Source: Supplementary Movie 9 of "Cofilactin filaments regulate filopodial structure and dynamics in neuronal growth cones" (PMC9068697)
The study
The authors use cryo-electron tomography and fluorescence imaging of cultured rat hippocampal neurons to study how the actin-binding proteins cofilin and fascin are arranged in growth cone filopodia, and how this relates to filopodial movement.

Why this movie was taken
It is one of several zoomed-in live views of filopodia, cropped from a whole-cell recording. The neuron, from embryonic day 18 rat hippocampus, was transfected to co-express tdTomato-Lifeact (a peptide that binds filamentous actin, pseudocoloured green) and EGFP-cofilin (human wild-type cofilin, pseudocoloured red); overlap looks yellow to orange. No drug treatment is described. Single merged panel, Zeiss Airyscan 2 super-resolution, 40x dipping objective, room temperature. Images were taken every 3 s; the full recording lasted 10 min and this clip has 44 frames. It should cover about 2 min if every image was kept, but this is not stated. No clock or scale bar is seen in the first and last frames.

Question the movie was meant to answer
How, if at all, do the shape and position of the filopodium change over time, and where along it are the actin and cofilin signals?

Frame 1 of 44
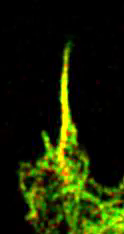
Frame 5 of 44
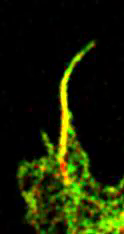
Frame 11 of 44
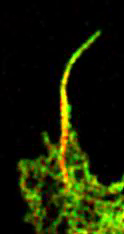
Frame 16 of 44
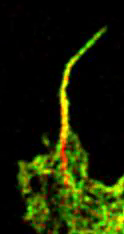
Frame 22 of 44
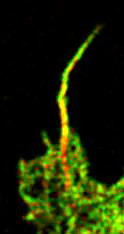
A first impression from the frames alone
A cofilin-dominated zone first expands toward the tip, against flow, then its outer edge retreats rootward. Seen: the cofilin-dominated, Lifeact-poor signal starts at the root and its outer edge reaches well up the lower shaft by about frames 9 to 12, sometimes with a rather abrupt boundary. It then moves rootward at a pace similar to the bends. Established: cofilin binds cooperatively, and filopodial barbed ends face the tip. Inference: an expansion phase (decoration or Lifeact displacement advancing toward barbed ends across many filaments nearly in register) was followed by an advection phase. A shared boundary across the bundle would imply coordination between neighbouring filaments, perhaps through lost fascin cross-links. Simple transport from the tip cannot explain the outward phase.

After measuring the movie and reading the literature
Actin label fades; cofilin does not visibly advance
In one filopodium, in one event, the zone that looked like cofilin growing up the shaft appeared because the actin label faded along the shaft; cofilin stayed level or fell there, and the later rootward shift kept pace with a bend in the shaft.

First, what is missing. Deciding between cofilin binding and Lifeact loss needs an actin label that does not compete with cofilin, a fascin channel, focus data and a binding-deficient cofilin; none exists here. All numbers concern one event in one filopodium of one cell.

Filopodia of this neuron carry cofilin at the base and Lifeact toward the tip. The first reader saw the cofilin-coloured zone climb the shaft and slide back, and proposed that cofilin spread toward the barbed ends, in register across filaments.

The moving colour boundary is there. It rises from about y=160 to 124 by frames 9-11, then returns to about 144. Movie 9 is clipped in both channels, so I aligned it to the same filopodium in the less-clipped Movie 6. The ratio edge jumps there too, so it is a real ratio change and not only display.

What changed is Lifeact. In 7 of 8 positions along the shaft the ratio rose, with Lifeact down 0.32-1.34 log2 and cofilin between -0.47 and +0.15. The cofilin edge showed no net tipward move during the jump. Lifeact steps were simultaneous within the power of the test, which misses fronts above about 5 px per frame. Cofilin advance during these frames is therefore not supported, nor is the inferred coordination between filaments.

Some measurements go the other way. Just before the clip begins one cofilin threshold (R>150) moved tipward by 16 px, though lower and relative thresholds did not. Cofilin gained slightly at y 108-120. Lifeact texture and a side lobe moved tipward while cofilin texture moved rootward. Root cofilin fell, so tilt may contribute. Later in Movie 6 cofilin appears to extend tipward slowly (by eye).

The retreat holds up: cofilin edge, ratio edge and bend each move rootward at about 1 px per frame, as retrograde flow would give. A fit over a wider window gave half that for the cofilin edge.

The cause of the dimming is untested. Bleaching is unlikely, since the rest of the growth cone kept its signal. Loss or rearrangement of uncoated actin as the veil withdraws is my preferred inference; displacement by cofilin remains possible because the two compete.

The source paper describes a movable transition region and shows this filopodium as a bend. In vitro work shows cofilin clusters spreading between bundled filaments. What remains new is only this event's time course, so I score it low.

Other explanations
1. Cofilin decoration advancing tipward during frames 5-12: 0.07. For: ratio edge advances; early R>150 shift. Against: cofilin level or falling in 6 of 7 bins that redden and no net tipward edge move during the jump.
2. Cofilin replacing Lifeact without detectable added cofilin, or a filament twist change releasing Lifeact: 0.2. For: overlapping sites on actin (PMC7717565); real ratio rise. Against: Lifeact also falls 0.79-0.84 log2 at y 84-108 together with flat or falling cofilin. Untested.
3. Focus, tilt or bundle lift: 0.15 as a contributor. For: root cofilin falls to 0.63-0.77. Against: mid-shaft cofilin 0.92-1.18 while Lifeact 0.69-0.78. No z data.
4. Display clipping alone: below 0.05; the ratio edge also jumps in less-clipped Movie 6.
5. Bleaching: below 0.05; Lifeact in the rest of this growth cone is 1.0-1.1 of start over frames 11-19 and in the top, left and bottom growth cones 0.98-1.02.
6. Spliced frames: below 0.03; even frame differences 7.4-9.2, near-constant offset.

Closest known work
Nearest: PMC9068697 (opened; the source): same filopodium, movable transition region. Left as new: only the time course of this one event, which shows Lifeact loss rather than cofilin gain. PMC10949937 (opened, passages): cofilin clusters remove fascin and promote clusters on neighbouring filaments in purified bundles; no such cofilin growth is seen here. PMC7717565 (opened, passages): Lifeact competes with cofilin, so Lifeact loss is ambiguous. PMC4337605 (not opened, abstract opening only): cofilin-induced change propagates to the pointed-end side.

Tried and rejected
My first draft called the outward edge mostly a display artefact; rejected because the ratio edge also jumps in less-clipped Movie 6. Reading cofilin from Movie 9: rejected, clipped. A linear cofilin-edge fit of 0.49 px/frame over frames 10-50 was set aside because the edge jumps bands after frame 42; it disagrees with the 1.0 quoted for frames 16-42. Ratio>0.8 edge in Movie 6 is unstable. Whole-frame template match gave r 0.66; tight crops worked. Clip emulation depends on gain: 1.6/2.4 resembles Movie 9, 1.6/2.0 less well and 1.0/1.0 gives no edge at the 0.3 threshold. Fixed-line kymographs of six filopodia are crude; some cofilin-bright zones there seem to drift slowly tipward (for example L3), not scored.

